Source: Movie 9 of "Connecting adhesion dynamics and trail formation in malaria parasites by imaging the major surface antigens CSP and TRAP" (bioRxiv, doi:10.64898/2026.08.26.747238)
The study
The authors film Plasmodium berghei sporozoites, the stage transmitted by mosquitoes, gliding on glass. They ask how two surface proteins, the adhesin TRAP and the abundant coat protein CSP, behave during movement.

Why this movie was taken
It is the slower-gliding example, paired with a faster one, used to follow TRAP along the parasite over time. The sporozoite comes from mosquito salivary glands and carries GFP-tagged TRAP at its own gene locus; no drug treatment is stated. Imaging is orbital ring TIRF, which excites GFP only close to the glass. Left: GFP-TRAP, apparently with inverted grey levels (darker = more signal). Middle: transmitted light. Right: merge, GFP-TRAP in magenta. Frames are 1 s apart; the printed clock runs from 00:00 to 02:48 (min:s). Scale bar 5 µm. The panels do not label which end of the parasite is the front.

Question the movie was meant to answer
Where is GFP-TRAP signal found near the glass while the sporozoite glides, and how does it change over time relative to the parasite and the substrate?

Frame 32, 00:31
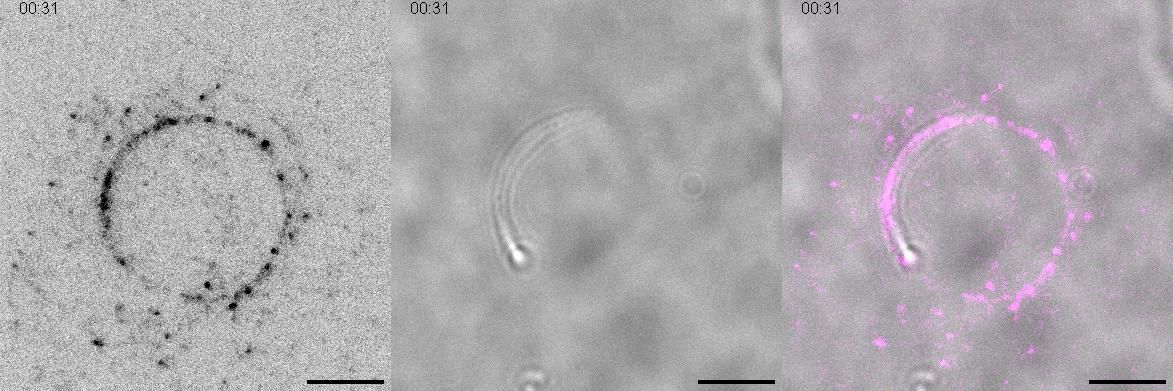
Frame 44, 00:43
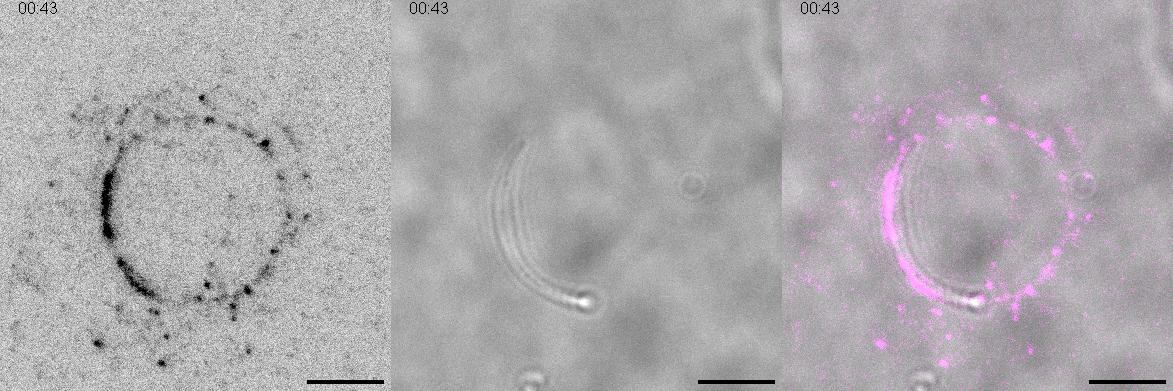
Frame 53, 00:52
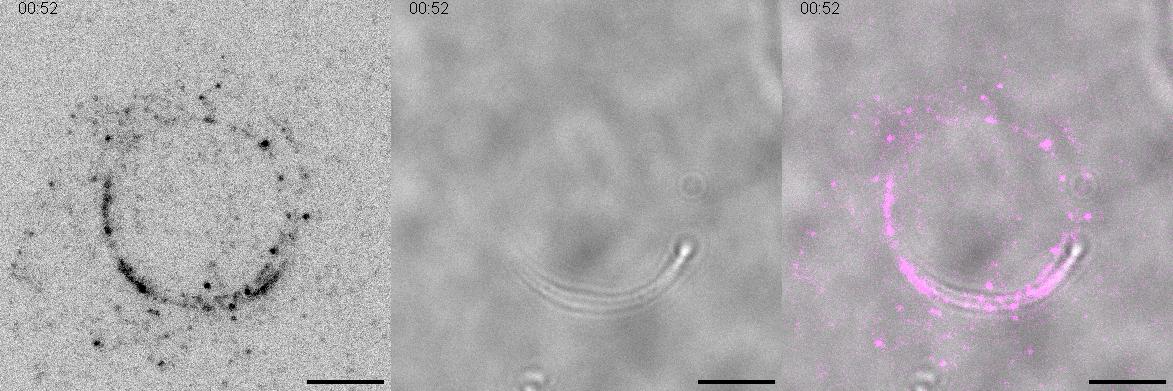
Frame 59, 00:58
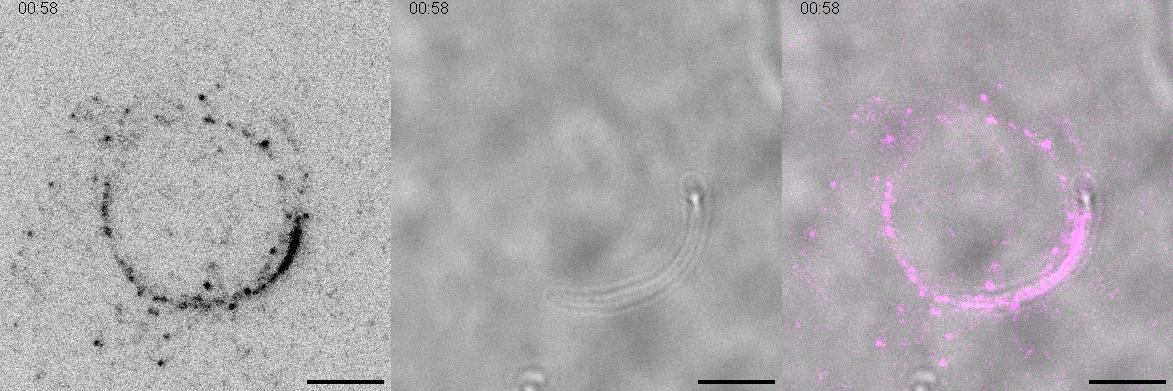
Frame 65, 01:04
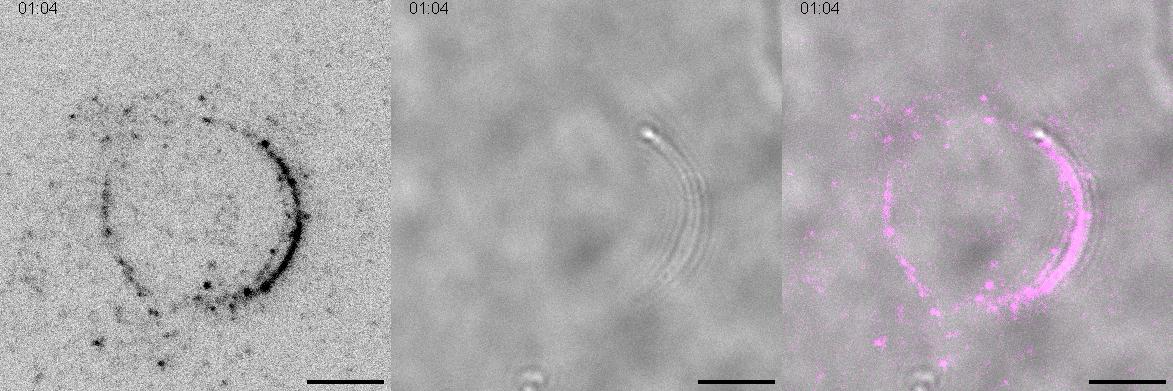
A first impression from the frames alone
Slow phases and rear TRAP condensation recur at the same sector of the circle on successive laps. Seen: the cell slows when its front is in the same sector on all three passes (about 00:33-00:39, 01:34-01:42, 02:39-02:42). A dense rear focus at about 01:45 and the rear focus at 02:48 lie on nearly the same spot of glass, one lap apart. Inference: some stick-slip may be set by place (glass heterogeneity, old TRAP, tilt of the circle) rather than by an internal adhesion cycle. That could explain why rear TRAP amount does not predict speed. Other slow phases (02:00-02:10) occur elsewhere, and three passes are few.

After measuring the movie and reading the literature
Malaria parasite's slow spots not tied to place
One circling malaria parasite slowed in the same part of its circle on two laps and weakly on a third, but its speed pattern as a whole did not repeat from lap to lap, and the 'returning' adhesion spot was largely protein left behind on the previous lap.

The question was whether a circling sporozoite stalls at a fixed place, making stick-slip partly a property of the glass. First, the limits: this is one cell and three passes, no second slow many-lap glider was available, and adhesion turnover was not manipulated.

The slowing is real but uneven. Speed fell to about 0.3 µm/s at 36 s and 100 s, with the tip at 237° and 225°; the third pass shows only a shallow dip near 210°. So 2 of 3 passes slow clearly. Comparable slow phases occur at 342°, 162° and 151°.

Place gives mixed evidence. Because the path widened, the tip was 2.2-4.0 µm apart at the three slowings. The rear end, where published traction is largest, was closer: 0.9-1.9 µm. That favours a rear snag. But speed does not recur one turn later, whether plotted by tip angle (r 0.06, p 0.72) or rear angle (r -0.02, p 0.75). A three-pass trough looked significant (p 0.011), fails without the last four frames, and the test is too liberal. Power is low: a planted strong pattern is found in 54% of runs and a single dip in 19%. This is absence of support, not proof of absence.

Old TRAP is a poor cause. GFP under the tip before arrival was near background at the slow points of passes 1 and 2, and trail went with faster movement (r 0.34, p 0.03). New TRAP on pass 3 was not greater where trail was denser.

The matching rear foci, one pair, are largely one deposit: background before pass 2, bright during it, persistent between passes, overlaid again on pass 3. The paper itself shows TRAP sites remaining as trail.

In Movie 8, one fast cell over 9.4 laps, the slowest points scatter and the place effect is not significant (p 0.11-0.19). Its left sector is slower on average (p 0.05), but in only 4 of 9 laps, in a sector picked after the fact.

I infer ordinary, irregular adhesion cycles that happened to align, as already described for circular gliders, with near-exponential trail deposition intervals in the source paper. The source paper plots this movie in body coordinates and does not test place. A patch catching the rear remains possible, at about 10%.

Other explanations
(a) Broad glass patch, obstacle or rear snag: about 15%. For: 3 of 3 passes, rear ends within 0.9-1.9 µm. Against: whole-profile recurrence absent by tip and rear, weak third dip.
(b) Old TRAP trail slows the tip or seeds new adhesion: about 3%. Just before arrival, GFP at the slow tip positions was near background on passes 1 and 2 (-6 to 5) and low on pass 3 (0 to 14), against an all-track median of 6.5. Trail ahead went with faster, not slower, movement (r 0.34, p 0.03; unexplained, one cell). TRAP gain on pass 3 was unrelated to prior trail (r -0.09, 54 non-independent angles). Old trail under the rear was not separately tested.
(c) Tilt or focus: about 8%. Tip brightness did not repeat (r -0.31) and related weakly to speed (-0.27); debris drift under about 2 px. Tip lift could still distort tip speed.
(d) Rear TRAP as the brake: about 4%. Rear-window signal rose with speed (r 0.38, p 0.03), the wrong sign for a simple brake; its lap correlation of 0.69 looks like place dependence. Both include old trail, so neither settles it.

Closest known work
Nearest: source preprint 10.64898/2026.08.26.747238 (opened): same movie, persistent TRAP trail, stochastic deposition, speed dips with adhesion release. Left as new: only the lap-by-lap test, whose result is null.
PMC12583564 (opened at passages): slow adhesion growth then fast movement in circular gliders, seen in instantaneous speed; no place test.
PMC12884444 (opened at passages): traction is largest at the rear and falls before speed peaks; no lap or place test. It makes rear position relevant, so I tested it.
PMC3406075 (abstract only): TRAP shedding by rhomboid needed for gliding.
Munter et al. 2009, cited in these as the source of the adhesion cycle, was not found and not opened.

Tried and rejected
Three-pass trough p 0.011: rejected, depends on the last four frames and is too liberal. Rear-signal lap correlation 0.69: not used, trail persists. Movie 8 left-sector p 0.05: sector chosen after the fact, one lap dominates. My first argument that the slow points lie 2-4 µm apart holds for the tip only; the rear is closer. Two tracking attempts in Movies 6 and 8 failed; the Movie 8 track used was checked on overlays. Trail-seeding test: nothing found, no positive control of its own. A check failed on an import; a check crashed in its last loop.

